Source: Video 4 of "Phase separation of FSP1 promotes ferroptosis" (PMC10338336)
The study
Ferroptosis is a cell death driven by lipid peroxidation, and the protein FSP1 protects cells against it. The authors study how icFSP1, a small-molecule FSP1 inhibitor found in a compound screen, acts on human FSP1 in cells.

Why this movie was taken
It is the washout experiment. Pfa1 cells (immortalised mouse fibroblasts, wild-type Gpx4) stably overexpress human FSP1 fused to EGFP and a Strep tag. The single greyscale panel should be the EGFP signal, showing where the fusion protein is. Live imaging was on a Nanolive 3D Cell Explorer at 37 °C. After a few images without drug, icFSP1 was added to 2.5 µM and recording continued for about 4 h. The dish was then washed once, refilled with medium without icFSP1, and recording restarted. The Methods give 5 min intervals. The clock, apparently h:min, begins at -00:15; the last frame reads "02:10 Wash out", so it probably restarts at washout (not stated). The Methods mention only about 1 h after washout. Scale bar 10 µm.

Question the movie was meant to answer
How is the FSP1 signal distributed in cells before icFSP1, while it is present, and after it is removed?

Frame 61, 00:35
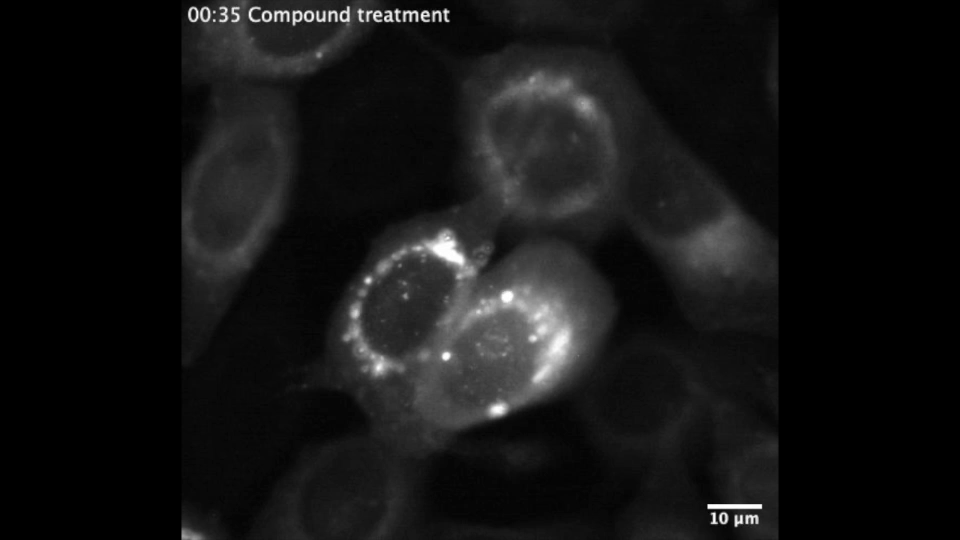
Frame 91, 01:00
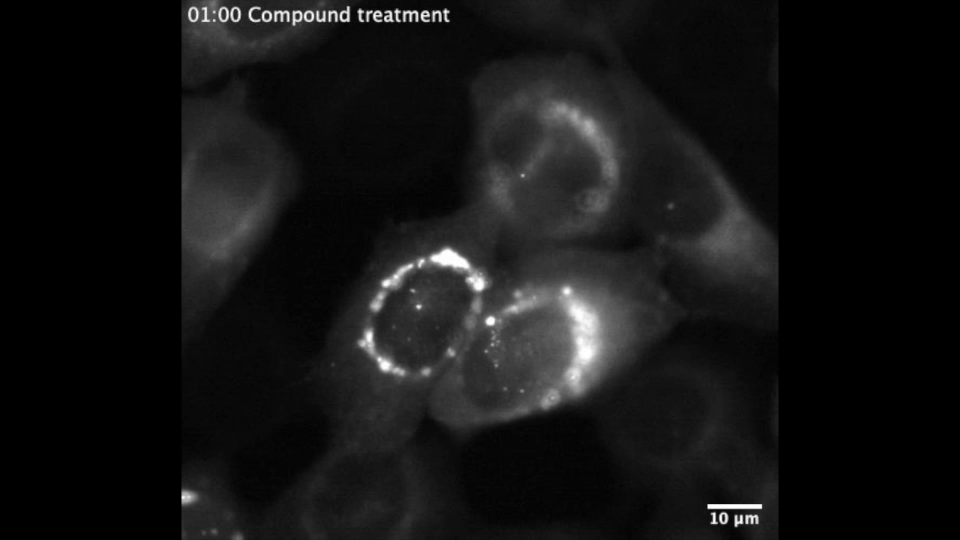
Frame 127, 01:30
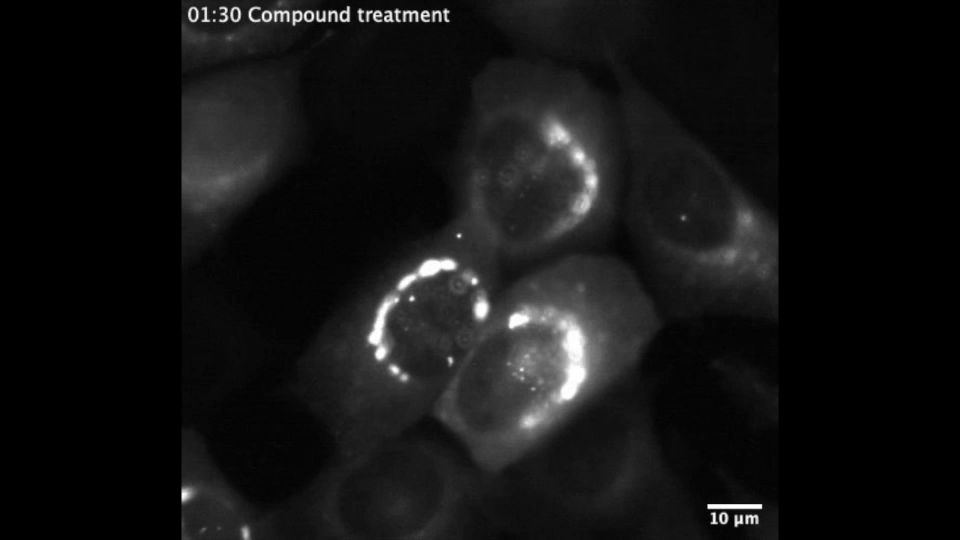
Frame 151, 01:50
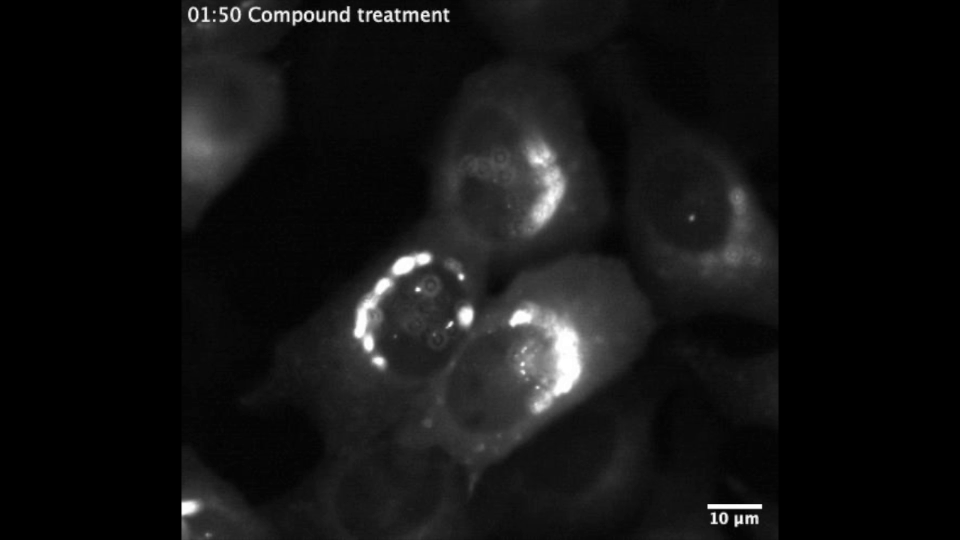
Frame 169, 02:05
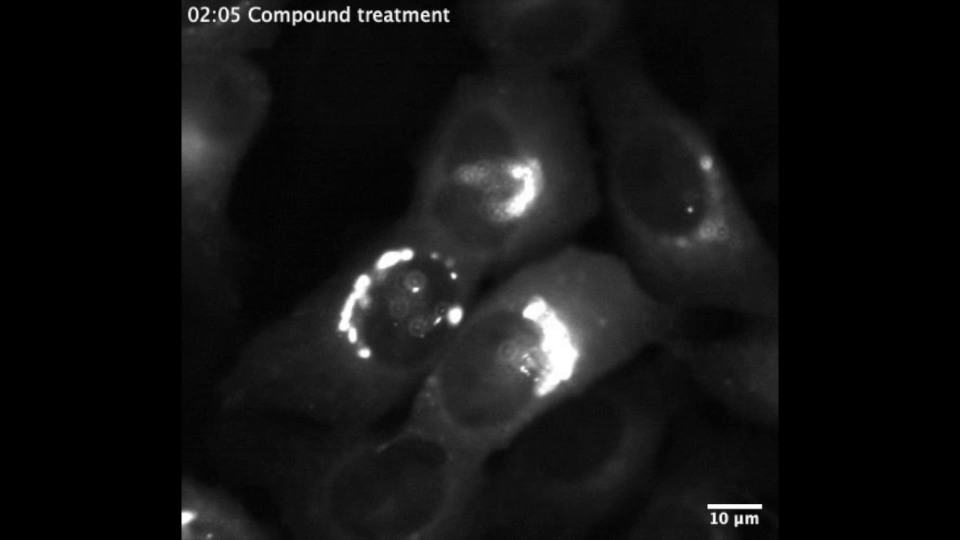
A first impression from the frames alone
Cells of similar FSP1-EGFP brightness respond fast, late or not at all. Seen: the central pair and upper cell form puncta by 00:05. The right-hand neighbour shows perinuclear bodies only from about 01:30. The far-left cell has no large bodies by 04:10, although both were about as bright as the upper cell at drug addition. The far-left cell looks slightly granular around 00:15-00:25 and smoother later, so small clusters may have formed without maturing. Inference: a condensation threshold set only by FSP1 amount does not explain the timing. Drug entry, NAD(P)H or FAD state, myristoylation, membrane content or nucleation may set the lag. Cell thickness confounds brightness.

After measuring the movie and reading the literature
Neighbouring cells form FSP1 droplets at different speeds
After the drug is added, cells in one dish gather the FSP1 protein into droplets at very different speeds; the fast cells measured in full hold more tagged protein in total, as the source paper's own figure suggests, but brightness per area does not predict the order.

The test this claim needs, FSP1 concentration per cell volume against lag across many cells, cannot be run on this movie. What follows is one field with ten cells or cell parts.

Responses to icFSP1 are unequal. Spot contrast jumps within 5 min in 5 of 10: the upper cell, the central pair and two cells partly in frame. The right neighbour makes large perinuclear bodies only at about 01:30, and the far-left cell makes none by 04:05. So the observation stands for large bodies.

'Late' and 'not at all' are less certain for small ones. Spots in the right cell pass noise at 00:10-00:15, but registration shows that the earliest spot is probably not the one that later grows. The left cell has a faint spot at 00:10-00:25 and late grain that falls at washout. Refocusing at washout and one textured pre-drug image keep this suggestive.

Brightness gives a mixed answer. Per unit area the two slow cells were as bright as, or brighter than, the fast upper cell at drug addition, as the first reader said, and per-area brightness at -00:05 does not rank the five brightest cells (Spearman 0.3). Total signal does better (0.90 in five cells, 0.73 in nine): the slow cells hold about 0.6 and 0.5 of the upper cell's total. Per-area brightness is distorted by shape: the right cell dimmed from 80 to 30 as it spread while its total stayed steady. However, totals of clipped cells are lower bounds, a fast top-edge cell was dim per area, a dim edge cell showed a brief spot, and the left cell has at least the right cell's total yet makes no large bodies.

Other movies add little. In Video 2 the dim cell ends with weaker spots, but contrast rises simultaneously in 3 of 3 cells. Videos 1 and 3 cannot test it.

The source paper already shows the main pattern. Extended Data Fig. 4h orders four Pfa1 cells by expression: two condense by 15 min, one by 60 min, one not at all. Fig. 2d shows many cells at or near zero condensates even at 240 min. NELF clusters in HeLa cells behave similarly.

I rate expression-graded condensation about 60% as the main explanation and a second cell-specific factor about 25%. Drug entry, redox state, myristoylation, membrane and nucleation are all untested here. What remains new is a mismatch in a few single cells, worth a z-stack experiment but not a finding.

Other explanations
1. A second cell-specific factor (drug entry, redox/FAD state, myristoylation, membrane, nucleation) sets lag or coarsening at equal concentration: about 25%. For: slow cells are as bright per area as the fast upper cell; left/right inversion; fast top-edge cell. Against: volume unknown; none of these factors is measured; totals differ about twofold.
2. Cell shape or recent rounding changed kinetics in the right cell: about 5%. For: it was compact at addition and spread over the next hour. Against: no independent test, one cell.
3. Left cell's bodies out of focus: about 5%. For: soft images at 01:35-02:35. Against: fine grain resolved at 03:40-04:00 while neighbours' bodies are sharp.
4. Left cell's bodies outside the frame: about 5%. For: clipped; its bright patch touches the edge at 01:35-02:05. Against: the patch is inside by 03:40.

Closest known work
PMC10338336 (source, opened): ED Fig. 4h has the same cells and drug with fast/late/none by expression. Left as new: slow cells that per area are as bright as a fast one, and the left/right inversion, each in single cells. PMC10427612 (passages read): NELFA-GFP in stressed HeLa; few large condensates at low expression, many at high; small clusters precede condensates. Same pattern, other protein and trigger. PMC6361590 (passages read): lag phase and sub-critical clusters in protein aggregation; cluster size distribution did not change with tracer expression; other system. PMC9342958 (listing only, a check, not opened): nucleation barrier and binary BCL10 assembly.

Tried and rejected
Spot counts in the left cell: pre-drug 10-28 overlaps later 15-41 and follows focus. A 2.5x contrast onset in static ROIs found no onset in right or left cell by 01:00, so early small spots there rest on local z-scores alone. Continuity of the right cell's early spot: not supported by registration. Per-area and nuclear brightness as concentration: fall as cells spread (left nucleus 75 to 40, upper 49 to 43 from 00:00 to 00:35). Top-edge cell total: contaminated by printed label and clipped. Video 1 brightness: display rescaled. My earlier reading that Video 2 shows lag following brightness: withdrawn, rise is simultaneous in 3 of 3 cells.

